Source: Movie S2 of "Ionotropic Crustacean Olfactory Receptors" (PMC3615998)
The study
The authors look for the olfactory receptors of the spiny lobster Panulirus argus, using gene and protein detection in the olfactory organ and calcium imaging of its olfactory receptor neurons (ORNs).

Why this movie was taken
It is one of a set of recordings from a single ORN cluster, each with a different stimulus. One annulus of the antennular filament was cut out and opened opposite the sensilla to expose the ORN cell bodies. Cells were loaded with the calcium indicator fluo-4/AM (brighter when calcium rises). Here L-arginine (1 mM) was applied repeatedly in 1 s pulses; the methods give about 60 s between successive sweeps. Pseudocolour shows background-corrected relative change in fluorescence; no colour key is given, but dark blue appears to be the low end. One panel; the printed counter runs from 0.0 to 187.2 s, about 1.2 s per frame. A short subtitle should mark each stimulus. No scale bar is given.

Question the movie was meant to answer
Does calcium in the ORNs of this cluster change when L-arginine is applied, in which cells, and is it the same at each application?

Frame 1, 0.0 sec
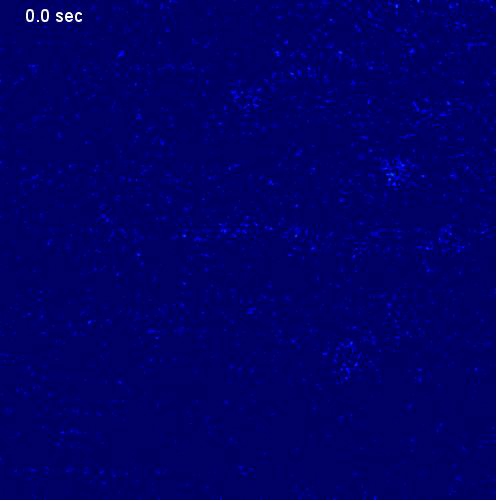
The tissue is a cluster of olfactory receptor neurons in the lobster's antennular filament, now at rest, with no stimulus marked. In spiny lobsters, each aesthetasc sensillum is served by a cluster of a few hundred bipolar neurons. Each neuron sends a dendrite into the hair, where odorants bind, and an axon to the olfactory lobe of the brain. The cut annulus exposes the cell bodies, so fluo-4 reports calcium there rather than at the receptors themselves. From other work on lobster ORNs, odorant binding opens channels in the dendrite. The resulting depolarization probably raises somatic calcium, largely through voltage-gated channels. Other lobster ORNs are inhibited by odorants, and some burst spontaneously, so a calcium rise counts as odour-evoked only if it follows the pulses.

L-arginine, an amino acid of the kind that leaks from prey, will test which neurons carry a suitable receptor, and repetition will test whether they answer reliably. At present calcium is near baseline throughout the cluster: the signal is uniformly low, with a few weak, grainy patches roughly the size expected of somata. These may be well-loaded cells with small fluctuations, or just noise. Because the image shows change, resting neurons are nearly invisible, so a dark area may still contain healthy cells.

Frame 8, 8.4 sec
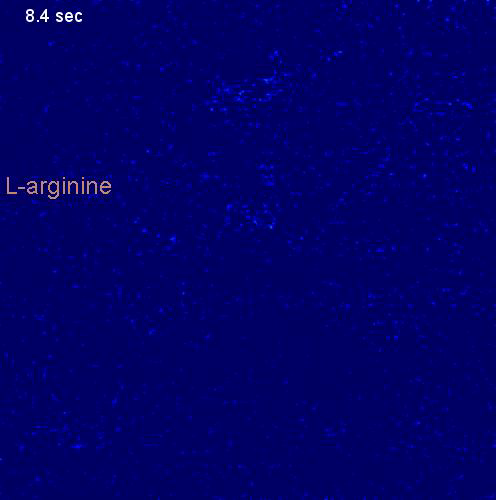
The cluster has not visibly answered L-arginine yet: about 4 s after the stimulus is first marked (by 4.8 s), somatic calcium is still near baseline throughout. A few soma-sized patches brighten weakly and fade within one or two frames, but they do so before the marker too. The most telling is a cell near the middle of the cluster, which brightens at 2.4 s, dims, brightens again at 6.0 s and has largely faded by 8.4 s. Its second rise follows the marker, but is hardly larger than the first, so it can't be credited to the odour.

Recurrence at the same spot makes these patches more likely to be loaded somata than scattered noise. Their flicker could be small spontaneous calcium changes or simply signal fluctuation in well-loaded cells. The silence may mean that few or none of these neurons carry an arginine-sensitive receptor, or that the pulse has not yet reached the dendrites. An inhibitory response would be hard to see against a baseline this low.

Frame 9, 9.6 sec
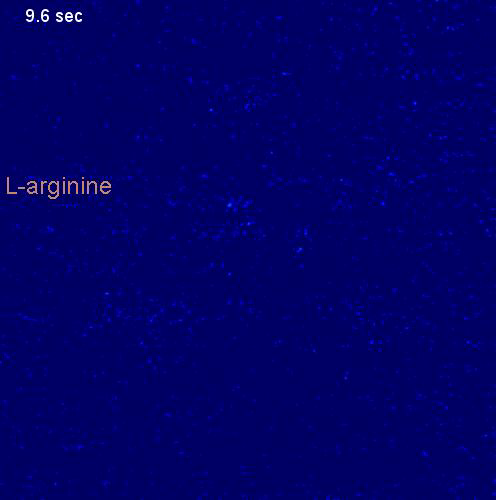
The cluster still shows no calcium response to L-arginine, about 5 s after the stimulus was first marked. The weak signals have only traded places: a patch of somata in one part of the cluster dims, while one nearer the middle persists with a slightly brighter speck and a small spot beside it appears. None of these outgrows the flicker seen before the marker, and no soma fills in as a whole, as a cell with a real calcium rise should.

The 1 s pulse, if the marker is accurate, should be over, so an excitatory response strong enough to drive calcium entry at the soma would probably have begun by now, unless delivery to the dendrites is slow. The continued quiet makes a strong, widespread response to this application less likely. It does not rule out a late response in a few cells, receptor activation too weak to raise somatic calcium, or inhibition.

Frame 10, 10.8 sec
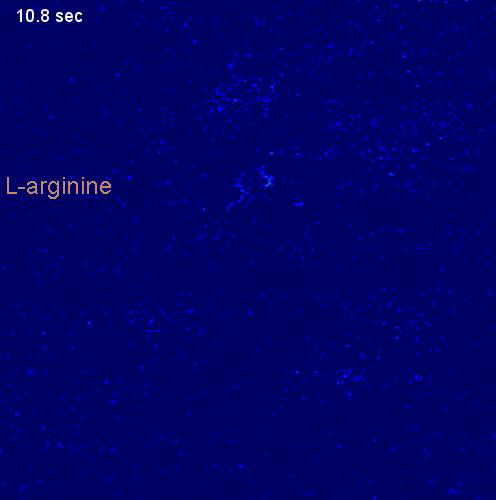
The cluster still shows no clear response to L-arginine about 6 s after the marker, though two weak signals are worth following. Near the middle, the speck seen at 9.6 s gives way to two short, curved streaks slightly to one side. Neither is brighter than the flickers at 2.4 or 6.0 s. Farther up, a faint patch of roughly soma size is visible again, at about the level it already had between 6.0 and 8.4 s, so it is returning rather than growing.

If these are late calcium rises, they should strengthen and fill the same somata over the next frames. A curved streak could be calcium in the thin cytoplasm around a nucleus. It could equally be the edge of a well-loaded cell that shifted slightly, since movement appears as change in this kind of image. One frame can't separate these from the earlier flicker, and the rest of the cluster stays near baseline, so any response starting now would involve only a few neurons.

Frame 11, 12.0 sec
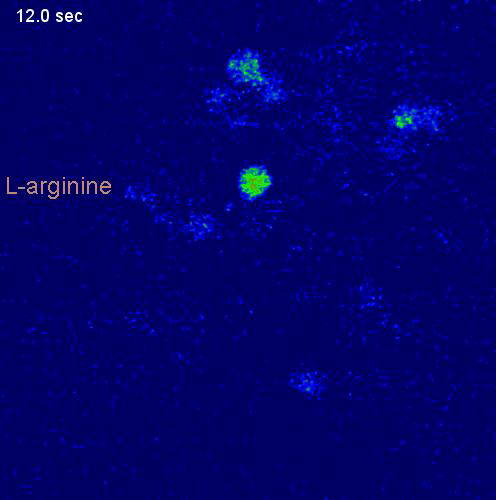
Several neurons now raise somatic calcium together, the first convincing candidate response to L-arginine. Within one 1.2 s interval a round soma near the middle of the cluster fills completely and becomes the strongest signal. One above it and one to the side rise less, the latter only in part, and a handful of others brighten faintly while most of the cluster stays near baseline. The two streaks at 10.8 s flank the middle soma and may have been its earliest rise, but the faint patch above did not strengthen; a different soma just beyond it lit up.

Such synchrony suggests a shared trigger, probably arginine reaching the dendrites, with depolarization then opening calcium channels. The unequal strengths could reflect receptor number, sensitivity or dye loading. My earlier reading of the silence as evidence against a response was premature: the roughly 7 s lag may be delivery time, or the label may mark the pulse only loosely. A coincident spontaneous burst or a mechanical disturbance remains possible until the next pulse.

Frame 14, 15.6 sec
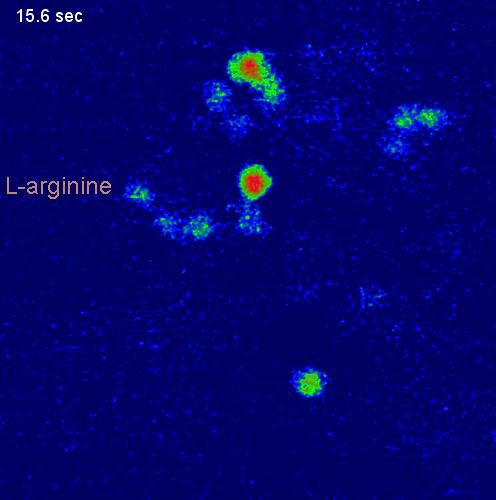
The responding neurons keep accumulating calcium over these 3.6 s, and more join, so this is a sustained rise in about a dozen somata. The middle soma climbs further, and the one above nearly catches up. A distant, isolated soma goes from faint to strong, and three in a row beside the middle cell build up more gradually. Because the same cells brighten in place, tissue movement becomes an unlikely explanation.

The climb outlasts a 1 s pulse, probably because arginine lingers around the dendrites or continued firing lets calcium in faster than pumps remove it; release from internal stores could add to it. Differing onsets and slopes may reflect sensitivity or uneven odour access.

Not every cell simply ramps. The side soma noted at 12.0 s fades most of the way to baseline by 14.4 s and returns, while its neighbours stay raised, perhaps reflecting intermittent firing. A soma just below the middle one lights up only now, in the spot that flickered at 2.4 and 6.0 s, the first time before the stimulus was even marked. It may therefore be active on its own, and its rise can't yet be credited to arginine. Most of the cluster stays near baseline, consistent with a selective response.

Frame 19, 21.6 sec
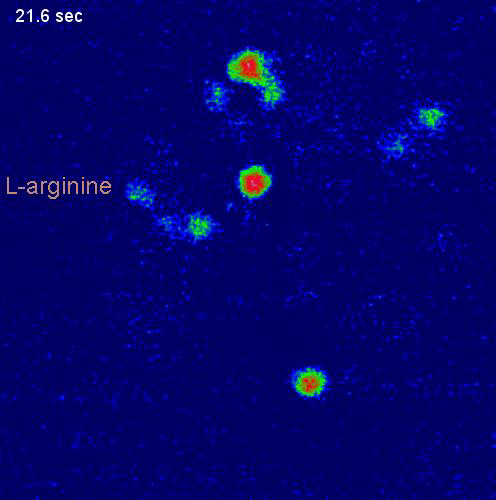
The responding neurons are diverging: the strongest hold a high calcium plateau while several weaker ones already recover. The middle soma changes little over these 6 s and the one above climbs slightly further before levelling off. The isolated distant soma is still slowly rising. In the plateau cells, calcium entry probably now roughly balances removal by pumps and exchangers, though dye saturation could also flatten the top.

Recovery differs too. The inner side soma, whose first flash ended by 14.4 s, now ends its second: it falls steeply over about 3 s, reaching near baseline by 19.2 s, while its neighbours persist. Two flashes of a few seconds each look more like separate spike bursts than one graded response, so it could be a bursting neuron triggered by the odour or firing on its own. The soma just below the middle one also comes and goes in two humps, near 15.6 and 19.2 s, which fits its flickering before the response began. A weak cell between the middle and upper somata simply fades. No new responders clearly join.

The stimulus label has stayed on for about 17 s, so it can't time a 1 s pulse, and any delivery lag is uncertain.

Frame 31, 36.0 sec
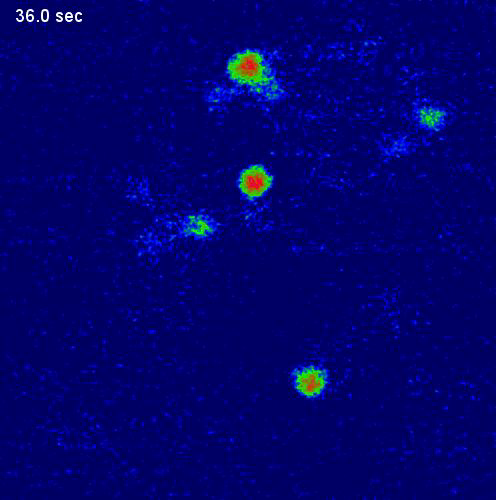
The responding neurons are now clearing calcium, but slowly and unequally. The middle soma stays close to its plateau through these 14 s, while the one above it and the isolated distant soma, no longer rising, ease down slightly. The weaker cells lose proportionally more: the outer two somata of the row lose roughly half or more of their signal, and the two beside the upper soma fade steadily. The innermost of the row and the outer cell at the side barely drop.

Such gradual decline probably means calcium entry is waning and pumps and exchangers are slightly ahead of it. Sustained firing, lingering arginine or dye buffering could each prolong it, and saturation could hide an early fall in the brightest cells.

A faint patch appears beyond the row by 26.4 s and persists, possibly a weak, late responder. The stimulus label disappears between 28.8 and 31.2 s without any abrupt calcium change, so its end does not mark a step in the response.

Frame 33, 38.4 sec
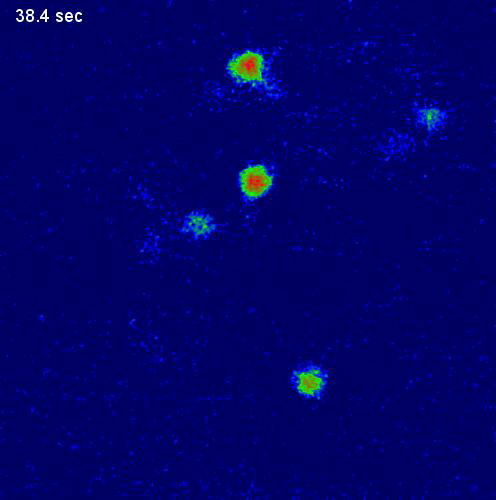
Recovery continues with little visible change over these 2.4 s. The middle and upper somata remain strongest and slip only slightly, and the isolated distant soma loses most of its bright core, continuing the slow decline it began earlier. No new neuron joins.

The weaker cells all look fainter in the last frame, including the innermost soma of the row, the outer side cell and the two beside the upper soma. The background grain also falls by about half in that frame, so this shared dimming can't be read as a new step in recovery. At this stage the row's innermost soma and the outer side cell have lost little.

The slow decline of the strong cells fits waning drive while pumps and exchangers, probably including Na⁺/Ca²⁺ exchange, remove the remaining calcium. They may lag the weak cells because they keep firing, have more calcium to clear, or still nearly saturate the dye. Whether the cells return to baseline before the next pulse will affect how fairly the two responses can be compared.

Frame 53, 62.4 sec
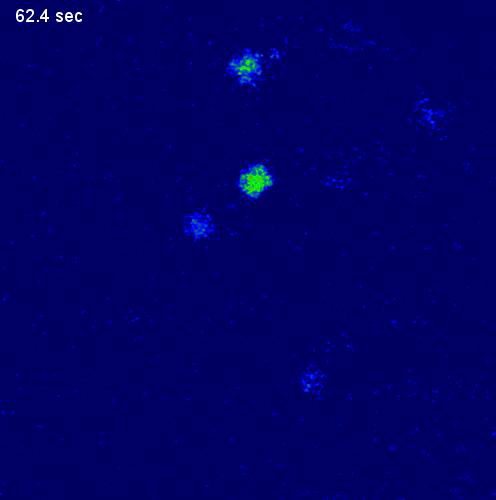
The main responders clear much of their calcium over these 24 s, each at its own pace. The upper and middle somata both decline, but the upper one falls further, leaving the middle soma strongest and still well above baseline. The isolated distant soma weakens steadily until almost nothing is left. It drops below the innermost soma of the row, which started weaker but declined little until the end. A shared clearance rate, even with dye saturation, would probably have kept their order, so these cells likely differ in how long calcium entry continues, or in pumping, exchange or buffering.

Meanwhile a few neurons fire up on their own, with no pulse due. The soma just below the middle one brightens at 39.6-40.8 s. A weak cell between the side group and the distant soma flashes at 40.8-43.2 s. The inner side soma flashes again at 55.2-56.4 s. Each lasts only a few seconds and none coincides with a general rise, so these are probably spontaneous bursts, which also occur in lobster ORNs without odour (PMC3325939).

The background also dims at 62.4 s, so the last drop may be exaggerated. The next pulse is due about now but is not marked; if it comes, the middle cell will start from incomplete recovery.

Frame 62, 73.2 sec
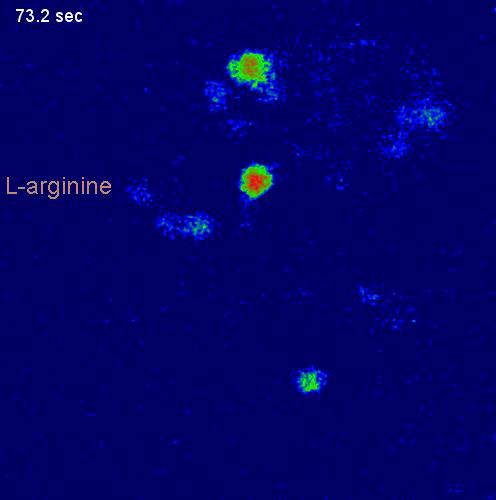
The cluster answers L-arginine a second time, and largely with the same neurons, so their response is repeatable. Calcium kept falling until 69.6 s, leaving the middle soma much nearer baseline than at 62.4 s. By 72.0 s, with the stimulus marked again, the middle, upper and distant somata had jumped, and all three climb further by 73.2 s. The outer two cells of the row and those beside the upper soma reappear more weakly.

This onset comes about 60 s after the first, matching the pulse interval, which makes coincident spontaneous bursting unlikely for the main responders. Arginine probably depolarizes their dendrites again, reopening somatic calcium channels. Some receptor sensitivity evidently survives the first pulse.

The inner side soma flashes at 72.0 s and dims 1.2 s later, much as it did after 12.0 s. Since it also flashed at 55.2 s without a pulse, it is probably a bursting neuron that arginine can trigger as well. The label and the rise now come almost together, whereas the first rise lagged its label by about 7 s. The two labels are 66 s apart and the rises 60 s, so the labels don't time the pulses and the true delay stays unknown.

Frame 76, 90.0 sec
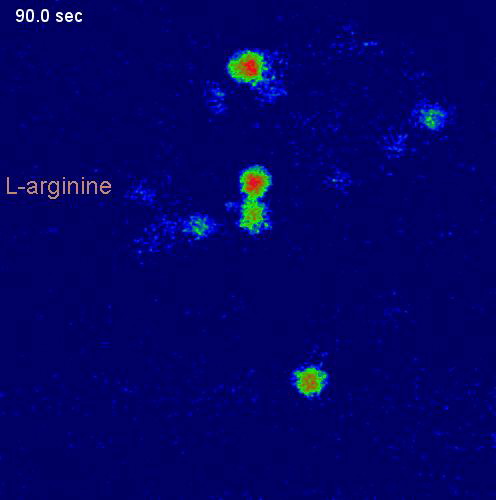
The main responders repeat their sustained calcium rise, but a neuron just below the middle soma breaks the pattern, firing up about 17 s after the others. It is almost silent until 87.6 s, then fills strongly by 90.0 s, while no other cell jumps with it. A new arginine pulse would probably have raised the others too, so the trigger is likely its own: a burst of spikes opening calcium channels. The same spot flickered at 2.4 s, before any stimulus was marked, and again around 6, 16-19 and 40 s, so this is a much larger version of activity it already had. Lobster olfactory organs contain spontaneously bursting ORNs whose timing odorants can reset (PMC3325939, PMC7224200); this is probably one, though a delayed arginine response remains possible.

Elsewhere the middle, upper and distant somata all climb until about 80 s and then ease slightly together. The inner side soma flashes again at 74.4 s and is down by 78.0 s as its neighbours persist, repeating its double flash after the first pulse. The weaker row cells already decline, so response duration seems partly cell-specific.

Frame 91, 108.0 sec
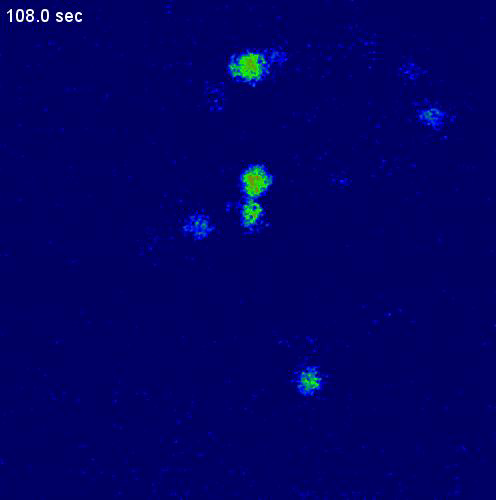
The neuron just below the middle soma now makes its second strong surge, which strengthens the case for a spontaneously bursting ORN. Its calcium falls most of the way by 96.0 s, surges again from 97.2 s and by 102.0 s exceeds every other cell, then drops steeply by 108.0 s. No arginine pulse is due, and the other responders decline throughout. Each surge is probably a train of spikes opening calcium channels, and each fall the pause that lets pumps and exchangers catch up. Lingering arginine could still promote the bursting; a recording without odour would be needed to tell.

The middle, upper and distant somata lose calcium slowly, the distant one proportionally most, as after the first pulse. The burster's clearance within seconds shows that fluo-4 and extrusion can be fast here, at least in that cell. The responders' long tails therefore more likely reflect continued firing or calcium entry, though slower extrusion in those cells remains possible.

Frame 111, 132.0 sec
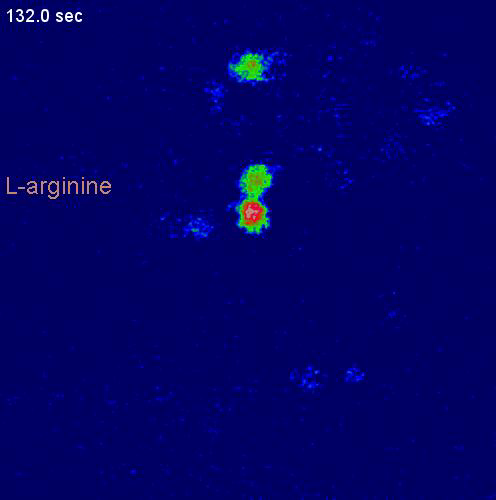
L-arginine drives the same main neurons a third time: the middle and upper somata jump between 130.8 and 132.0 s, 60 s after their second onset. Their arginine sensitivity evidently survives two earlier pulses, though incomplete adaptation can't be excluded. The distant soma has only begun to return, and the weaker cells have barely started, so it is too early to compare amplitudes. The label came on at 124.8 s, about 6 s ahead of the rise, unlike the near coincidence at the second pulse, so it again only loosely marks delivery.

Before this pulse, the middle soma fell to a weak signal, lowest near 128-130 s and below the upper one. After the first pulse the middle cell had ended above the upper, so response duration is not strictly fixed per cell, though the difference is modest.

The suspected burster makes a third strong surge, rising from 112.8 s to its highest level at about 123 s while the responders decline. It is already falling as arginine arrives and shows no added rise by 132.0 s, strengthening the case for intrinsic bursting. Near-saturated dye could still mask a small response.

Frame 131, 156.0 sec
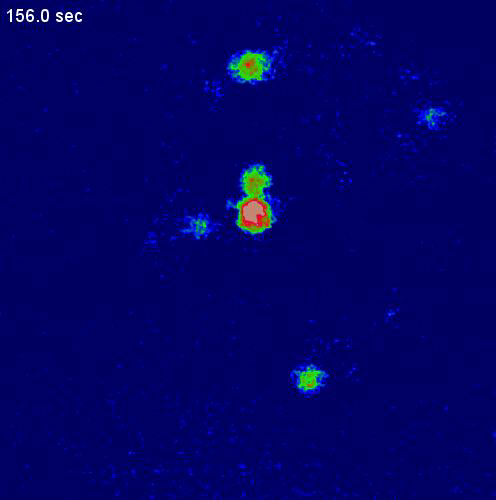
The third L-arginine response now recruits nearly the whole earlier set of neurons, so the cluster's selective pattern is reproducible. The distant soma fills strongly by 135.6 s, the row cells and those beside the upper soma return, and the middle and upper somata reach their highest calcium by about 140 s before easing. All three strong somata peak a little lower than after the first pulse, and the weak ones clearly lower, which fits adaptation, though dye bleaching could do the same. Weak responders again recover first: the outer two row cells largely fade by 147.6 s, while the innermost persists. The inner side soma again only flashes, at 133.2-134.4 s. A weak cell beside the distant soma flickers up unevenly, most at about 148-150 s, too irregularly to credit to the pulse.

The suspected burster does rise again after the pulse. Its calcium turns upward at 134.4 s, reaches the top of the display by about 140 s and stays high through 156.0 s, whereas its earlier surges collapsed within several seconds. Arginine probably prolonged or retriggered its firing, as odorants can in bursting lobster ORNs (PMC7224200). An unusually long spontaneous burst remains possible, since this cell also surged without a pulse.

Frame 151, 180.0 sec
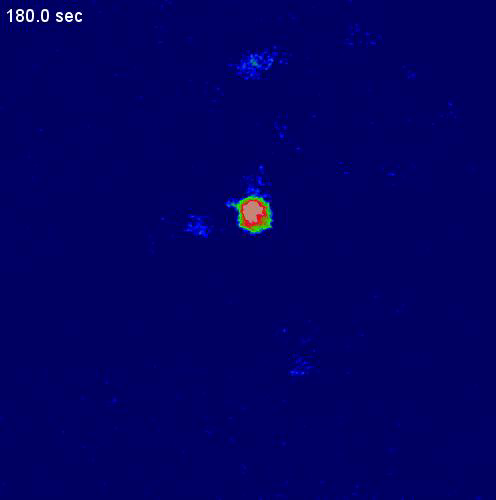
The arginine responders clear their third calcium rise while the suspected burster stays high, separating the two behaviours. The distant soma falls fastest, to a weak signal by 164.4 s and almost nothing by 171.6 s. The middle soma fades more gradually to near baseline by 180.0 s, while the upper one keeps a modest signal, repeating the order after the second pulse. Their drive has probably ended, leaving pumps and exchangers to remove the calcium. The inner side soma flashes once more at 157.2-158.4 s with no pulse due, as it did near 55 s, so it too probably bursts on its own between responses.

The suspected burster barely changes over these 24 s, although it earlier cleared within seconds. Calcium must still be entering or being released, or extrusion is failing. Continuous firing or a lasting depolarization could explain this, but so could calcium overload in a damaged cell; saturation at the top could hide separate bursts. My suggestion that arginine prolonged its activity is now less secure, because this plateau outlasts most of the other cells' responses. Arginine could still have triggered a self-sustaining state.

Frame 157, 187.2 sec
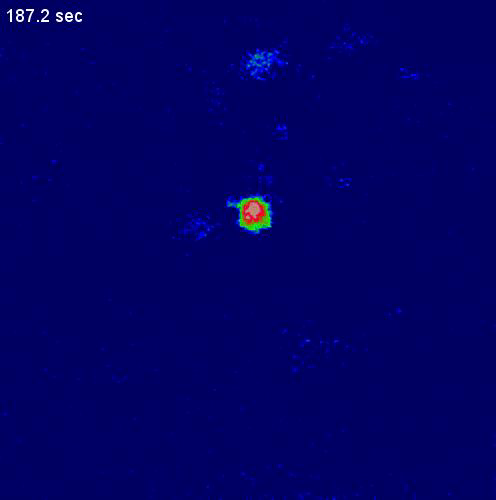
The suspected burster finally begins to lose calcium, but only slightly: its strongest core shrinks, mostly between 182.4 and 186.0 s, while the soma stays far above every other cell. Calcium removal is probably now just ahead of entry or release. This slow easing contrasts with its earlier collapses within seconds, so firing or depolarization has probably waned rather than stopped. It slightly weakens the idea of runaway overload in a damaged cell, without excluding it.

The upper soma keeps its modest signal. The middle one was still hovering just above baseline, so its low level at 180.0 s was partly fluctuation; it nearly vanishes by 187.2 s. No fourth response begins, and at the 60 s rhythm none would be due until about 192 s, after the recording ends.

Across three applications, arginine repeatedly raises calcium in much the same set of neurons, but not identically. Peaks and durations mostly shrink from the first pulse to the third, most clearly in the weak responders, as adaptation would produce; bleaching of the dye could add to it. The burster's activity is not reliably pulse-locked, so only comparison with the other stimuli could show what arginine contributes.

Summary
Olfactory receptor neurons of one cluster detect odorants on dendrites inside the sensillum; depolarization there probably opens voltage-gated calcium channels at the exposed somata, where fluo-4 reports the rise. Until 10.8 s the cluster showed only weak flicker, part of it from a soma just below the middle one. By 12.0 s several somata rose together, and about a dozen were raised by 15.6 s, led by the middle, upper and distant cells. The strongest held plateaus, then cleared calcium slowly over tens of seconds, while weaker cells recovered sooner.

Much the same set rose again by 72.0 s and by 132.0 s, 60 s apart. Two neurons behaved differently. The one below the middle soma surged to peaks near 90, 102 and 123 s without a pulse, rose again after the third pulse and stayed high, easing only slightly by 187.2 s. The inner side soma flashed briefly after each pulse, but also near 55 and 157 s. Both are probably bursting neurons.

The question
Yes, calcium rises with L-arginine in a selective set: strongly in the middle, upper and distant somata, more weakly in the row cells, the side cells and those beside the upper soma. They answer all three applications, but not equally: peaks and durations mostly shrink from first to third, most in the weak cells. The outermost row cell stays above half its peak for about 24, 17 and 12 s. Adaptation to repeated pulses is known in lobster ORNs (PMC7224200), but dye bleaching isn't excluded.

Companion recordings of the same cluster serve as controls. At the same times, L-aspartate and acetylcholine give no pulse-locked rise in the middle or distant somata, the outer row cells, the outer side cell or those beside the upper soma, whereas acetylcholine drives a different cell three times. A mechanical effect of delivery is therefore unlikely. The innermost row soma, another side cell and, less regularly, a cell at the upper soma's position also answer aspartate, so they are more broadly tuned. The label doesn't time the pulses, inhibition would be hard to see, and saturation may hide differences at the peaks.

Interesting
First, the burster's raised periods lengthen from several seconds to over 40 s. At its position a cell also fires repeatedly after a food-extract pulse and then again unprompted, fires once off-pulse with aspartate, and stays quiet with acetylcholine. Odour-modulated intrinsic bursting is thus more likely than damage alone, though the order of the recordings is unknown and late calcium overload remains possible. Long odour-free imaging with patch recording, then pulses at different burst phases, would test it.

Second, arginine responders stay raised for tens of seconds after a 1 s pulse. The innermost row soma stays above half its peak for about 45-55 s with arginine but only 13-17 s with aspartate. Slow extrusion is therefore unlikely to explain its tail; longer firing or lingering arginine fits better, with moderate confidence because the colour scale is not calibrated. Recording spikes and tracking delivery with an inert dye would separate these.

Third, the shrinking responses could be adaptation or bleaching; confidence is low with three trials. Longer intervals between pulses, with dim illumination, should restore the responses if it is adaptation.

